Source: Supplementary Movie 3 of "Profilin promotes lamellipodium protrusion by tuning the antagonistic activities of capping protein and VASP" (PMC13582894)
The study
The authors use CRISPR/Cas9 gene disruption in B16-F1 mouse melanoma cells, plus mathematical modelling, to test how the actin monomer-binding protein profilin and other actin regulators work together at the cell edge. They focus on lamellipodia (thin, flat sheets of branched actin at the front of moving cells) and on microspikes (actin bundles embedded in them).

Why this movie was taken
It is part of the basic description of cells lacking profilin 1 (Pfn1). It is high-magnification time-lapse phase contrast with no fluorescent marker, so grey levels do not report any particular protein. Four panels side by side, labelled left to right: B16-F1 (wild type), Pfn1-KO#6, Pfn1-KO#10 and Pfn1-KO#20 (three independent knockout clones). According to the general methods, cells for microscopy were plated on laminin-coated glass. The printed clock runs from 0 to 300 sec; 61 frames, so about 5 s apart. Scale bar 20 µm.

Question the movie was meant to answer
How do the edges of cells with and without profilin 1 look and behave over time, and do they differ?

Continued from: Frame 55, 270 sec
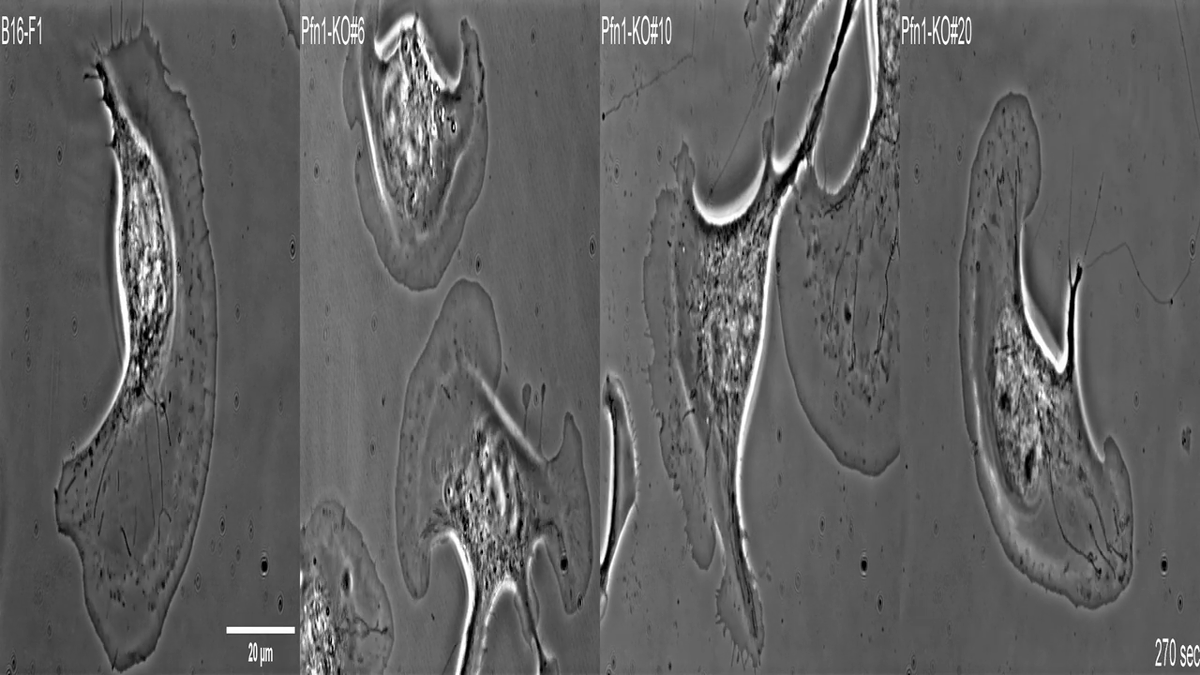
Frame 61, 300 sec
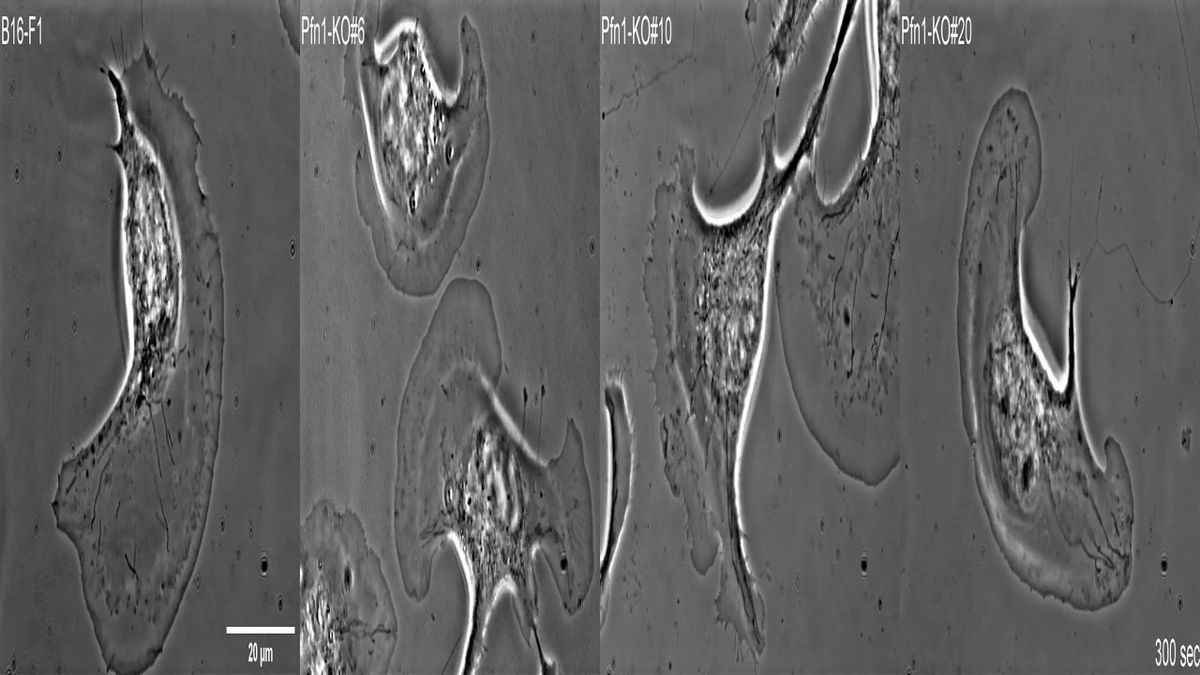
The wild-type cell keeps crawling, but its front no longer advances evenly. The middle and rear margin each gain about 2 µm, while the edge toward the spiky upper end lags and its toothed step extends farther down the front. There, assembly has probably lost locally to retrograde flow or contraction, leaving bundles or short retraction fibres. The small spur on the rear margin lengthens, suggesting continued resistance from adhesion.

The #20 tail drains further, creeping a few micrometres to a forked, stalk-like tip, while the nucleus slides about 1 µm along the crescent and the front gains about half a micrometre. Clone #10's neighbour advances up to about 1 µm with a smooth edge; its main front is ragged and pulls back by about half a micrometre, and the small sheet at its end narrows. Clone #6's fronts gain about half a micrometre or less, with the gap still open.

Over five minutes, therefore, these cells build flat protrusions without profilin 1. The wild-type front advanced 15 to 18 µm, #10's neighbour about 10 µm, and the other knockout fronts about 4 to 7 µm where they kept growing. Every measured knockout edge was slower than wild type here, but so few cells cannot establish an average difference.

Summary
These B16-F1 cells crawl by assembling a branched-actin sheet in front and contracting and peeling adhesions behind, with no protein labelled here. The panels are squeezed sideways about 2.25-fold, so distances are corrected for that. Most of the wild-type front advances 15 to 18 µm in 300 s (3.0 to 3.6 µm/min) at a nearly constant rate. Its body moves farther, about 25 µm, releasing tethers by 30 s and again around 200–210 s, and elongates. A fold travels sideways along its front for about 170 s at roughly 10 µm/min and merges into one lateral end; by 300 s the other end is toothed.

All three profilin-1 knockout clones maintain thin, spreading edges, but these advance more slowly: #10's neighbour about 10 µm, clone #6's fronts about 5 to 7 µm, and #20's 4 to 5 µm. The upper part of #10's main front gains 6 to 7 µm by about 230 s and then stalls, while its lower part withdraws. Clone #6's lower cell notches from about 45 s; the retraction reaches the base of the sheet by about 165 s and spreads sideways, leaving old margin as lobes, stalked knobs and finally beads on threads.

The #20 tail loses a corner by about 50 s, slides from about 75 s, pauses near 215–235 s and drains. Its nucleus slides about 9 µm along the crescent, away from the tail base, but only about 3 µm toward the front.

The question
The movie answers this partly. Frames at 0 and 300 s show clearly that cells without profilin 1 still make and extend lamellipodium-like sheets. Every measured knockout edge advances more slowly than wild type, at about 1 to 2 µm/min against 3.0 to 3.6. Smoothness does not separate them: #10's neighbour and the #20 crescent stay smooth and convex, whereas #10's main front, clone #6's lower sheet and, late on, the wild-type edge become irregular.

Slower protrusion is therefore well supported for these cells but not established as an average, from one wild-type cell and a few knockout cells. Fine lines that fit microspikes cross the wild-type sheet, but are hard to find in most knockout sheets. Phase contrast cannot prove that they are absent, nor report filament density or retrograde flow. In B16-F1 cells lacking Ena/VASP proteins, protrusion falls by 35% and microspikes are lost (PMC7239657), so weaker supply of actin to such elongators is a plausible cause that this movie cannot test.

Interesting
1. The #20 body slides sideways as its tail shortens (0–300 s), about twice as far as the front advances. Rear contraction may move the body without feeding frontal protrusion. The movement is clear; its cause is a guess. Imaging myosin II and adhesions while cutting the tail by laser would test it.

2. Two connected or adjacent cells in the #10 panel differ: one front advances, stalls and partly withdraws, while its neighbour advances smoothly throughout at about 2 µm/min. Tension from long extensions, or variable Rac activity or residual profilin 2, could limit the first. The contrast is clear, but the cause is uncertain. Severing extensions, a Rac biosensor and profilin 2 staining would separate these.

3. Clone #6's notch is not refilled but widens until much of one side of the sheet is gone, while parts of the old margin stay fixed and shrink to beads (45–300 s). Assembly or adhesion may fail locally and the failure spread, with a few adhesions pinning the remnants. The spreading retraction is clear, but not that profilin loss causes it. Labelled actin, Arp2/3 and adhesions, many wild-type cells and Pfn1 re-expression would test this.

